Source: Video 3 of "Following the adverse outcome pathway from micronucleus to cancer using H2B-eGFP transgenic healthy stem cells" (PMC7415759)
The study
The authors use KCB cells, a self-renewing, non-tumour stem cell line from koi carp (Cyprinus carpio) brain, to detect chromosome damage by live imaging. They expose the cells to known genotoxic compounds and count micronuclei (small chromatin bodies separate from the main nucleus in the same cell) and other nuclear abnormalities.

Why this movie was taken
It belongs to the basic description of nuclear behaviour in living cells. All cells carry a histone H2B-eGFP fusion (green, marks chromatin and so the nuclei); the grey transmitted-light image shows the cell bodies. One panel, with adherent cells cultured at about 26 °C. The treatment, if any, is not stated for this movie. The paper's time-lapse recordings were made with IncuCyte or Cytation 3 instruments, some for about 72 h; the instrument, frame interval and duration of this file are not given. No clock or scale bar is visible in the two frames seen.

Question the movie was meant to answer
How do the main nuclei and any micronuclei behave over time in individual living cells, and at what stages of the cell cycle do any changes occur?

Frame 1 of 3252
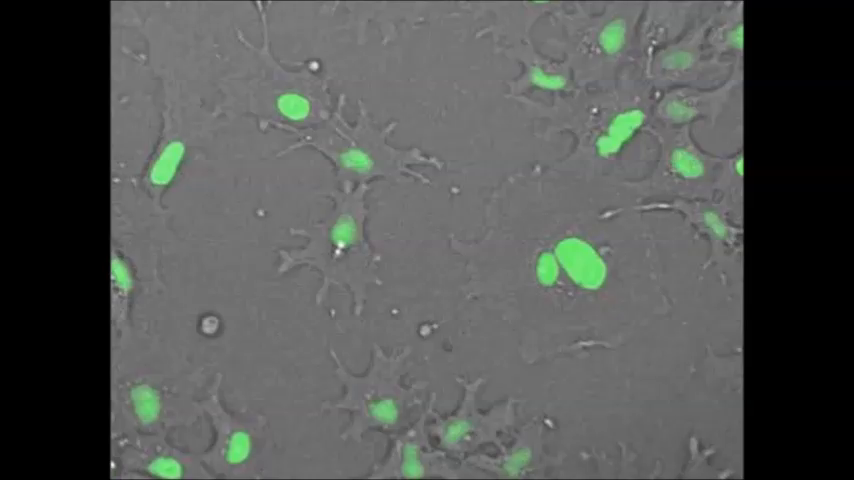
These koi brain stem cells carry their DNA wrapped on histones that include H2B-eGFP, so chromatin can be followed in living cells, while transmitted light shows the cell bodies. In a normal cycle, a cell copies its DNA in interphase, condenses it, dissolves the nuclear envelope and pulls the chromatids apart; an envelope then re-forms around each daughter set. A chromosome or fragment left behind can gain its own envelope and become a micronucleus. The movie can test when such bodies arise, and whether they persist, rejoin the main nucleus or are lost.

Most cells here are in interphase: they are spread and branched, with smooth oval nuclei, and no clear metaphase plate or separating anaphase sets are visible. Two cells stand out. One broad, thin cell appears to hold an outsized nucleus beside a smaller, smooth-edged one. The small body is big for a classical micronucleus (usually under a third of the main nucleus's diameter), so unequal chromosome segregation, failed cytokinesis or nuclear fragmentation are all possible; the large nucleus suggests polyploidy, though flattening would also enlarge it. Its neighbour has a knobbly, constricted nucleus: perhaps a lobed or budding nucleus, two overlapping nuclei, or early condensation. Its next steps should help decide.

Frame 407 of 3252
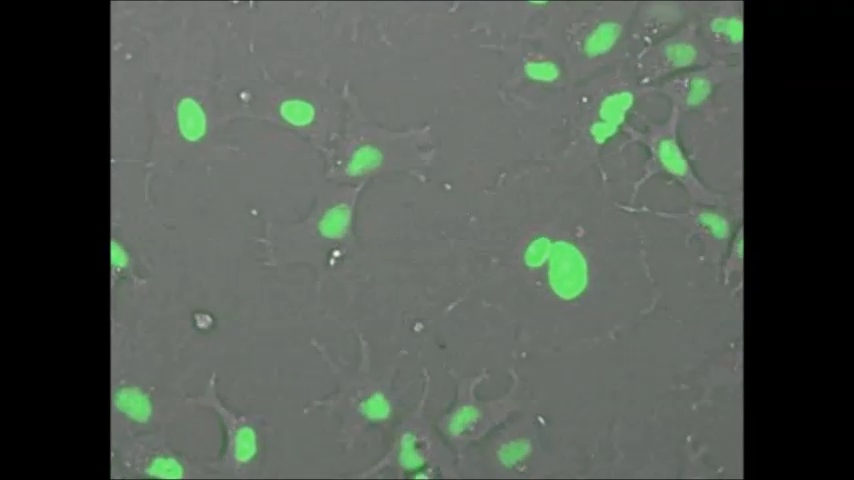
The cells are still in interphase: they crawl and remodel their processes, and none visibly enters mitosis. The cell beside the lobed nucleus, for example, now spreads fine branches around its neighbours.

In the broad cell, the large and small nuclei turn in the same direction, the small one swinging round the large one's end while staying in close contact. This supports their sharing one cytoplasm. In other cells, microtubules and dynein, or actin linked to the nuclear envelope, rotate nuclei; the same forces may act here, with or without a chromatin bridge, which the overlap would hide. Neither nucleus fragments, and their outlines remain distinct, so there is no clear sign of fusion.

The knobbly nucleus keeps its deep constrictions and its lobes move together. Early condensation now looks less likely, and a stably lobed interphase nucleus more so, though overlapping nuclei remain possible. The H2B-eGFP rise occurs across the whole field together with the background, so it probably reflects imaging rather than more histone.

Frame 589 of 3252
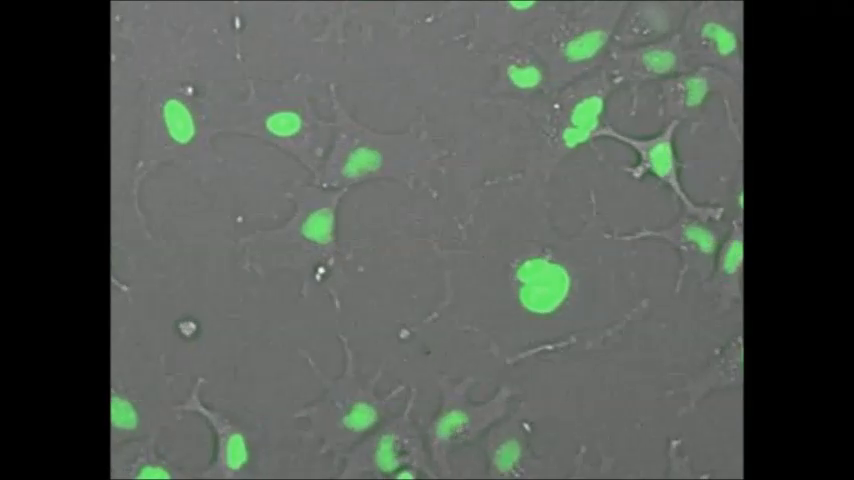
In the broad cell, the two nuclei are pressed together more tightly. The small one slides along the large one's flank while the large one shortens and rounds, until they form one bean-shaped outline with a notch. Cytoskeletal forces are probably still turning and packing them. The outlines are no longer clearly distinct as they were earlier, but this need not be fusion: the notch persists, and their joint footprint looks somewhat smaller, as expected if one slips over the other. The saturated H2B-eGFP signal would hide a boundary; separation later would argue against fusion.

The branched neighbour of the lobed nucleus withdraws its lower branches and gathers into a thicker, higher-contrast body with small protrusions, while its nucleus shortens. Loss of adhesion with actomyosin contraction probably drives this. It could precede mitotic rounding, but also fits migration or stress, and the chromatin shows no clear condensation or fragmentation. The lobed nucleus itself keeps its constrictions, further supporting a stable interphase shape.

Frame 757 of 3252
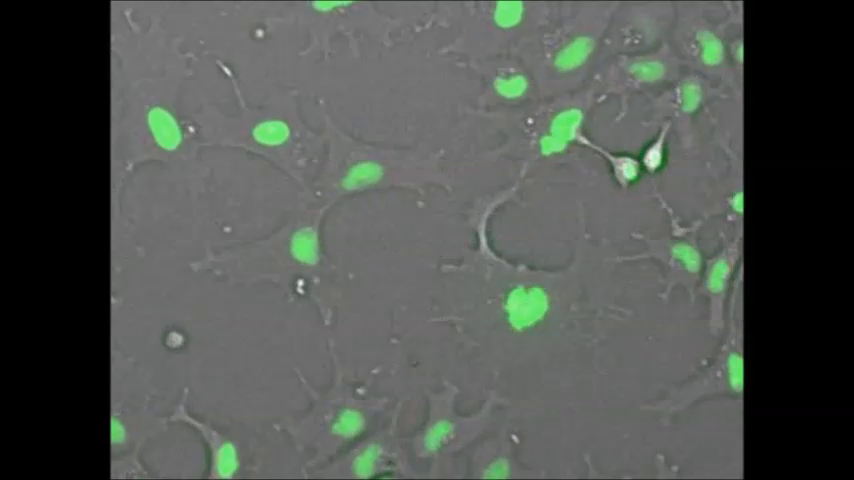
The contracted, branched cell beside the lobed nucleus has divided. Its nucleus becomes smaller, then two H2B-eGFP masses appear in one boxy body, which splits into two small bright cells. The gathering seen earlier was therefore probably pre-mitotic rounding. Rounding is incomplete: one daughter keeps the process toward the lobed nucleus, the other an upper process, while the lower process thins to a beaded remnant. No lagging chromatin or micronucleus is visible, though bright cell edges could hide one, and a fine midbody may still link the daughters.

In the broad cell, the cleft between the two nuclei stays visible until late, which argues against fusion. Then their joint outline shrinks and turns ragged, with a faint H2B-eGFP haze around it, probably as chromosomes condense and the envelopes break down. If so, both nuclei are entering mitosis together, as expected when they share one cytoplasm and its CDK1 activity. Pyknotic death remains possible; chromosome alignment or segregation would rule it out.

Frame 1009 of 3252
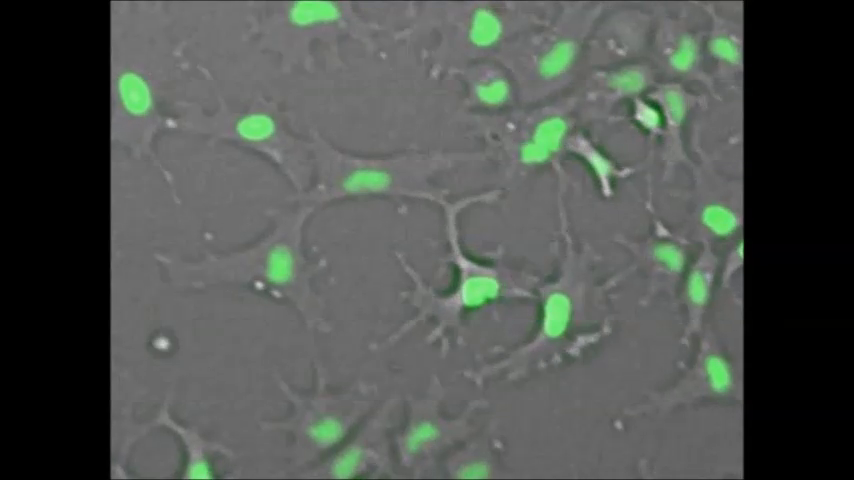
The broad cell completes mitosis, and its two nuclei become one chromosome set that divides in two. Its chromatin forms a single compact bar, consistent with a metaphase plate, then separates into two similar masses that move apart and enlarge as nuclei re-form. This rules out the pyknotic death I left open. Envelope breakdown probably let one spindle capture both nuclei's chromosomes, so the smaller body was apparently reincorporated through mitosis rather than interphase fusion. No separate small body remains, though saturated signal could hide one. The H2B-eGFP haze fades after division, consistent with histone returning to nuclei.

The daughters spread in opposite directions, linked by a thin strand, probably a cytokinetic bridge or retraction fibre; no chromatin is resolved in it. One nucleus is now notched, so re-formation need not give a smooth oval.

The earlier daughters join up by a process, then part and crawl away. The lobed nucleus keeps its constrictions as one daughter's process, which had lain across it, pulls back.

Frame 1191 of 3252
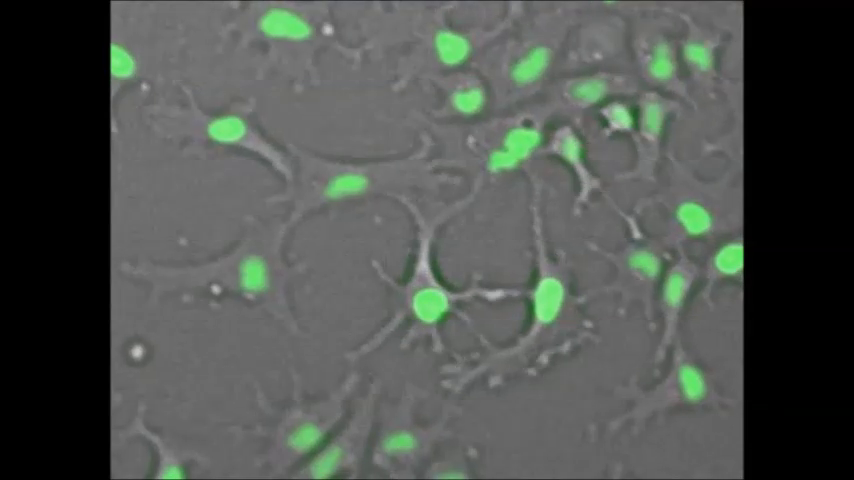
The broad cell's daughters are settling into interphase. The nucleus that re-formed with a notch loses it gradually and becomes smooth and nearly round, while its sister stays oval. Protein import and lamina assembly after mitosis probably inflate and smooth the nucleus, although rotation could hide the notch from view. Either way, the notch gives no evidence of a lasting defect, and I see no separate small body in either daughter. The strand between the daughters becomes straighter and thicker, with a swelling along it. This fits tension on a persistent cytokinetic bridge, but touching processes would look similar, and no H2B-eGFP is resolved in it.

The earlier daughters are still remodelling. One elongates and then shortens. The other reaches the remnant of the lower process through a fine thread, as its nucleus becomes more compact in outline, probably reflecting adhesion and contraction rather than another mitosis. The lobed nucleus stays deeply constricted beside them, without shedding a fragment or entering a visible mitosis.

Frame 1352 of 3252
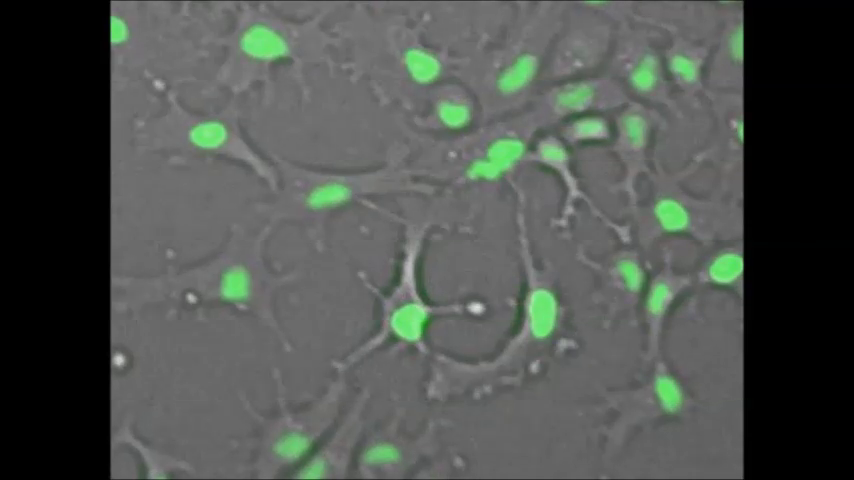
The broad cell's daughters thin their link almost to the limit of visibility. The swelling on the strand gathers into a compact bead, the side toward the oval-nucleus daughter shrinks to a few faint beads, and the main bead stays on a short stalk from its sister. This one-sided loss could be late abscission, with the midbody region kept by one daughter, and it strengthens the cytokinetic bridge reading; the aligned faint beads mean that a fine tether may remain. The bead looks large for a midbody alone, so trapped cytoplasm or recoil as the strand thinned is also possible. It carries no detectable H2B-eGFP, so nothing suggests a micronucleus or broken chromatin bridge.

The oval-nucleus daughter broadens its lower process into a lamella, probably by actin-driven spreading, while its sister loses the forked tips of its upper process. The sister's nucleus again shows a shallow indentation, so the earlier smoothing may have been partly rotation, or the nucleus is still deforming.

One earlier daughter elongates sideways between neighbours; the other keeps its fine thread to the process remnant. The lobed nucleus stays constricted.

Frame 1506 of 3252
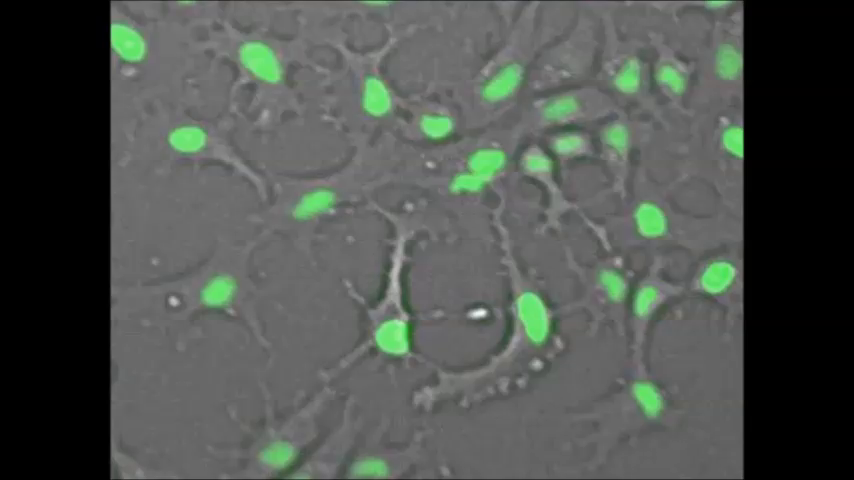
The daughters of the broad cell draw their bridge out into a barely visible thread. The stalk that tied the bead to the notched-nucleus sister thins into a line of faint beads, and a few lie on the bead's other side too. The bead itself shifts from midway between the two nuclei toward the oval-nucleus daughter and ends up elongated along that line. A second cut could be freeing a midbody remnant, but the alignment and stretching fit a fine tether still under tension better. The bead still has no detectable H2B-eGFP. The sister's indentation gives way to a flattened side, so its nucleus is still deforming, and her upper process thins. The other daughter keeps her lamella and sends a fine process toward the neighbour on her far side.

The lobed nucleus changes most: the cleft between its upper and lower lobes deepens, and each lobe looks smoother. They still touch, so this could be budding, nuclear fission without mitosis, or two nuclei sliding apart. My reading of a stable lobed nucleus is therefore less secure.

Of the earlier daughters, the sideways one flattens, probably re-adhering, and the forked one widens at its branch point. No cell visibly enters mitosis.

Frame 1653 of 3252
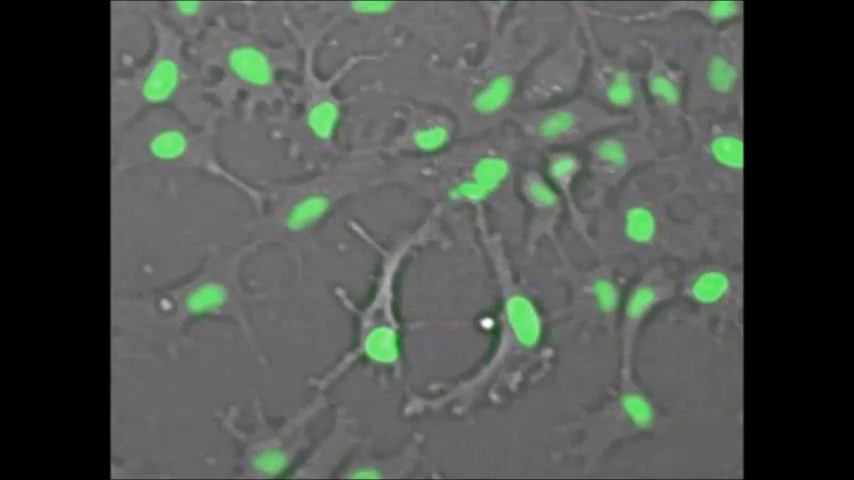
The broad cell's daughters move farther apart without clearing their bridge. The bead shortens from a rod to a compact sphere and ends nearer the oval-nucleus daughter, while a fine straight thread still runs from it to her sister. The bridge is therefore stretched rather than cut on that side. Released tension probably lets the bead round up, perhaps with capture by the oval-nucleus daughter, but she has not visibly engulfed it. It still has no detectable H2B-eGFP.

The sister's upper process leans toward the lobed nucleus and thickens. Its side branch meets a neighbour's process, then the contact gives way and leaves a straight, blunt stub.

The lobed nucleus stays joined: the cleft between its main lobes fills in while a narrow lobe is pinched at the lower end. This argues against completed fission and for a deformable, continuous nucleus, though overlap is still possible.

The forked earlier daughter loses her long branches, and her sister tapers into a process, consistent with migration. No cell visibly enters mitosis.

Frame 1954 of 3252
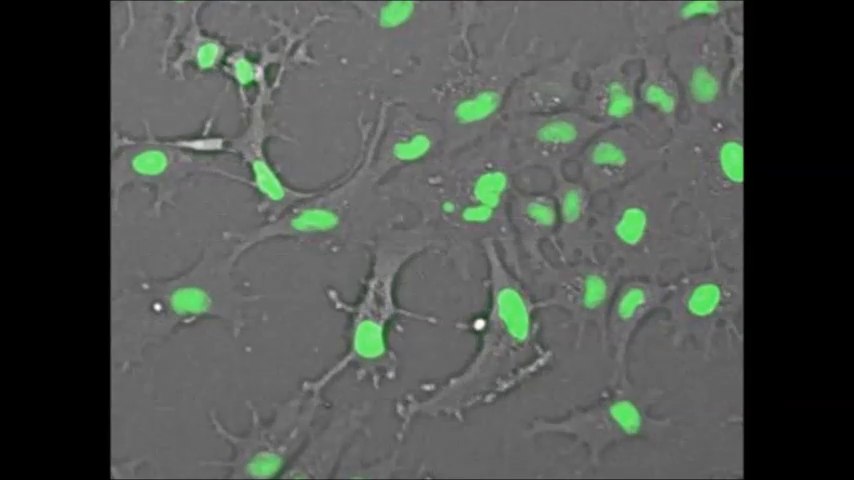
The lobed nucleus now sheds chromatin in interphase. The narrow lobe at its lower end first hangs on by a thin neck, then becomes a separate small round H2B-eGFP body that stays beside it, about a third as wide as the main lobe. The lower main lobe later draws away too, leaving at most a narrow contact. This corrects my view that the nucleus was staying whole: nuclear budding without mitosis now fits best. The small body is a good micronucleus candidate, but a fine chromatin thread could persist, and the cell's edge is too faint to confirm one cytoplasm.

A spread neighbour on the far side contracts, its nucleus compacts, and two small H2B-eGFP masses follow, so it has divided. No lagging chromatin is resolved.

Another cell crawls past, its nucleus stretching along its path, probably under cytoskeletal tension.

The sister of the oval-nucleus daughter thickens her thread toward the bead, then its outer part fades, suggesting the tether is failing. The bead still shows no H2B-eGFP.

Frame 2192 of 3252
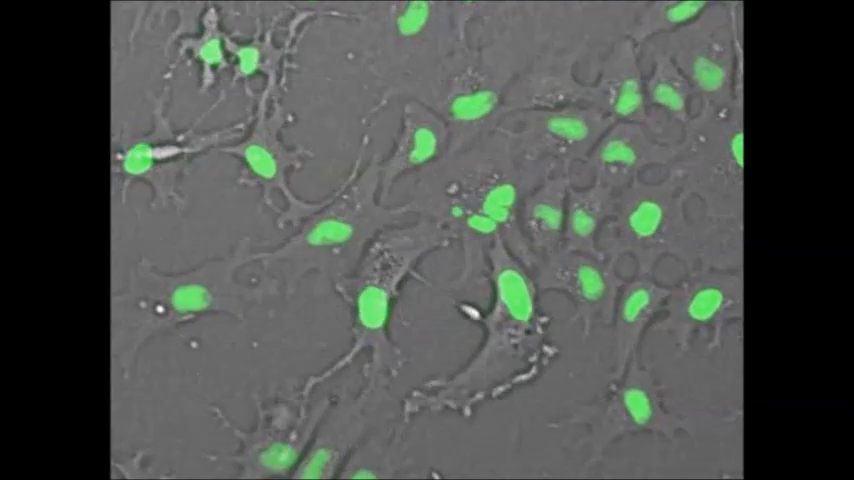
The budded chromatin persists as a distinct body. It stays round and compact and moves with the lobes of its parent nucleus, while granules cluster around all of them. That strengthens the case for one shared cytoplasm, and so for a micronucleus made in interphase, though the cell's border remains unresolved. It neither rejoins nor visibly fades. The nucleus keeps deforming: the lower lobe holds only a narrow gap or contact, and a crease deepens across the main lobe, so further budding is possible, or simply refolding.

The broad cell's daughters are still not clearly separate. The notched daughter's thread shortens to a stub, but a faint line continues from its tip to the bead. The bead, still without detectable H2B-eGFP, draws into a spindle whose long axis lies along that line, with its other end against the oval-nucleus daughter. This fits a residual tether pulling on the bead from both sides, so neither daughter has yet clearly kept it.

The notched daughter's upper process broadens into a granular sheet and her nucleus advances toward it, consistent with spreading and cytoskeletal nuclear transport. Her sister's nucleus also moves away from her ruffled lower edge. No cell visibly enters mitosis.

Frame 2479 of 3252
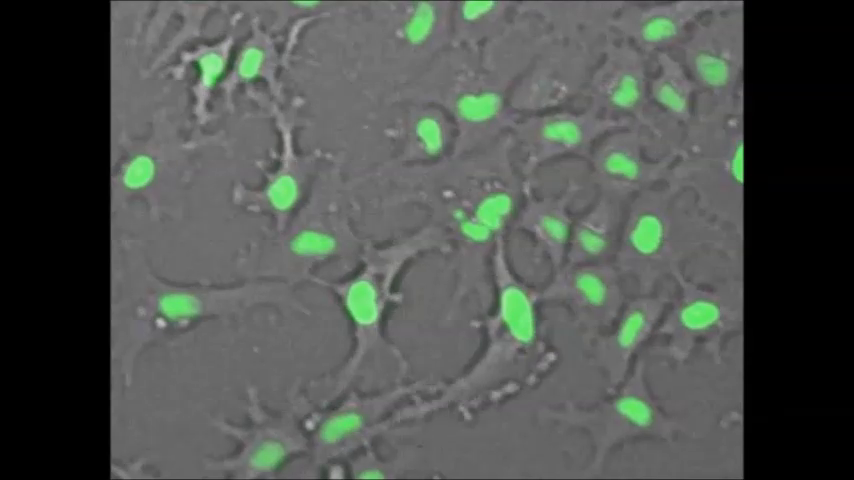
The cleavage remnant is drawn to the notched-nucleus daughter. A fine thread from her upper process to the bead becomes clearer, while a thin strand on the other side stretches from the oval-nucleus daughter and then lets go. The bead crosses the gap steadily with its long axis along the thread, shortens against the notched daughter's process, and is then no longer distinct. A directed path on a shortening thread fits active retrieval of the remnant better than drift. In other cells, shed midbodies are taken up by a phagocytosis-like process (PMC6639393), but uptake is not resolved here, and the last step coincides with slightly softer focus. The bead never shows detectable H2B-eGFP.

The notched daughter draws her granular sheet into a narrower process, and her indentation persists. The oval-nucleus daughter extends her lamella into a long, narrower process that reaches the cell moving up below, while a row of beads continues to mark the lamella's outer edge.

The budded body persists but ends closer to the lower lobe, perhaps touching it. That could be contact, overlap or early rejoining; softer focus hides the boundary. The main lobe's crease becomes shallower, favouring refolding over further budding for now. No cell visibly enters mitosis.

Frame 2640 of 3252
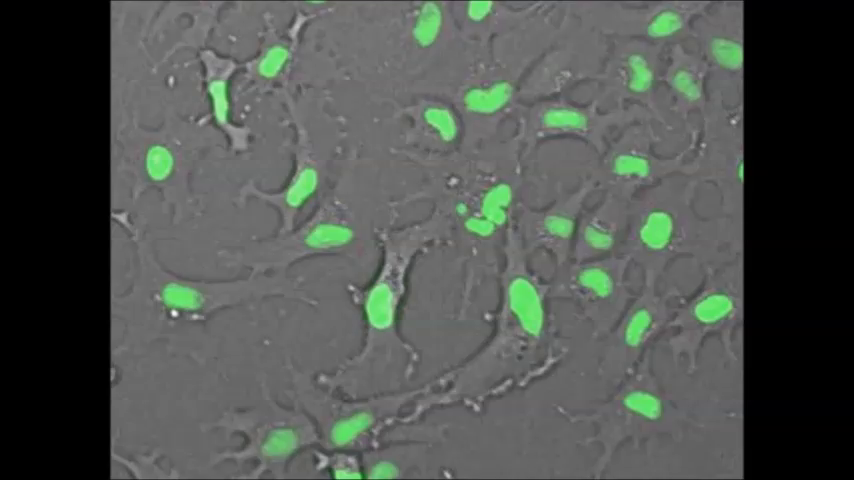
The budded chromatin persists as a separate body: a clear gap reopens between it and the lower lobe, so the early rejoining I considered now looks unlikely, and the close approach was probably contact or overlap. The parent nucleus keeps deforming. The main lobe's crease deepens again until a small rounded lobe is set off at its lower end, weakening my preference for simple refolding. Another bud is possible, but chromatin still joins this lobe to the rest. Sharper focus probably exaggerates the granules and edges, but not the changed lobe shape.

The notched daughter's nucleus becomes smoother while she spreads a lower lamella, and her sister's beaded lower margin becomes a ruffled edge, consistent with actin-driven protrusion.

One daughter of the far-side neighbour that divided earlier now narrows to a strap with flared ends, and its nucleus draws out into a rod along that axis. Cytoskeletal squeezing during migration fits better than a metaphase plate, since the cell has not rounded, no chromatids separate, and it is itself the product of a recent mitosis.

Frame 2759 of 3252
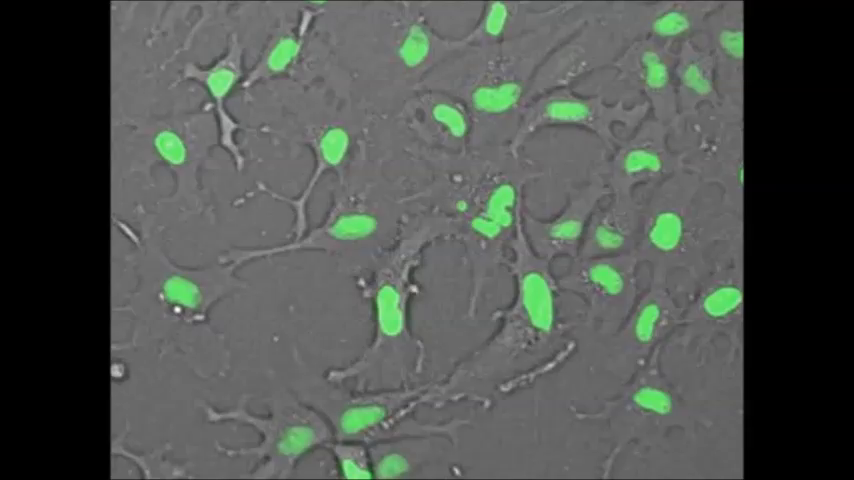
The strap-shaped cell relaxes the squeeze on its nucleus. The chromatin rod first becomes a teardrop with a tail, then a compact, blunt nucleus near the upper end, while the cell body behind narrows to a process. This supports interphase nuclear deformation during migration rather than a metaphase plate. The cell that crawled past it earlier also moves its now rounder nucleus forward, its rear thinning into a forked tail.

The budded chromatin stays separate and its gap from the lower lobe widens slightly; it looks marginally smaller, but too little to show loss. The lower lobe closes up against the main lobe, whose small rounded end remains attached, so no second bud has formed.

The notched daughter's nucleus narrows and regains its indentation, arguing against lasting smoothing. Her oval-nucleus sister keeps her broad, thin lamella. Its ruffled margin breaks into segments, but faint cytoplasm still fills the space behind them, so the edge is being rebuilt in patches, probably by local cycles of actin assembly and retraction, rather than withdrawn. No cell visibly enters mitosis.

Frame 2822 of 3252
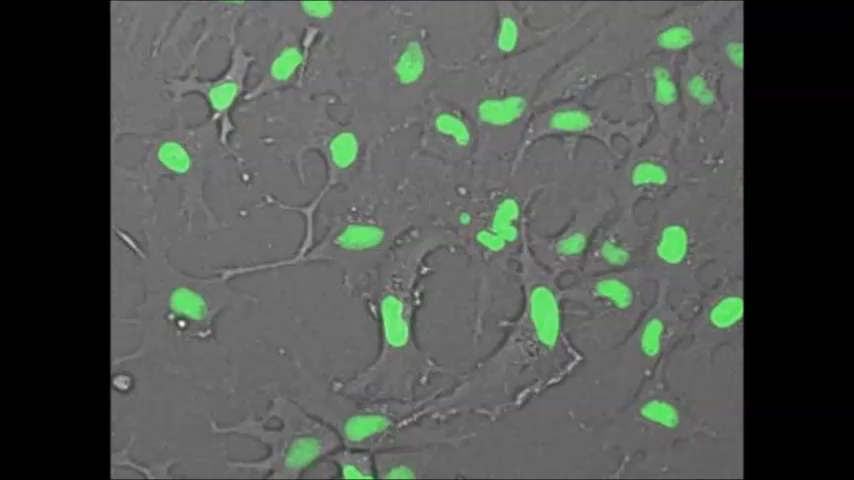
The oval-nucleus daughter keeps her lamella in place and repairs its edge. The margin segments join into one nearly continuous ruffled border, which turns back toward her body at the far end. Actin-driven ruffling at a held edge fits this better than a new advance, since the lamella does not clearly gain ground. Her sister's forked lower lamella broadens into a fainter sheet, while her nucleus keeps its indentation.

The formerly strap-shaped cell pulls in its trailing process, leaving a fine beaded thread, as expected when a migrating cell contracts its rear before every adhesion lets go.

The budded chromatin stays round and separate, with no further shrinkage, so the earlier hint of loss gains no support, and its gap from the parent widens slightly again. The parent nucleus keeps the small lower lobe attached. Another cell's bean-shaped nucleus becomes less notched, again showing reversible interphase deformation or rotation. No cell visibly enters mitosis.

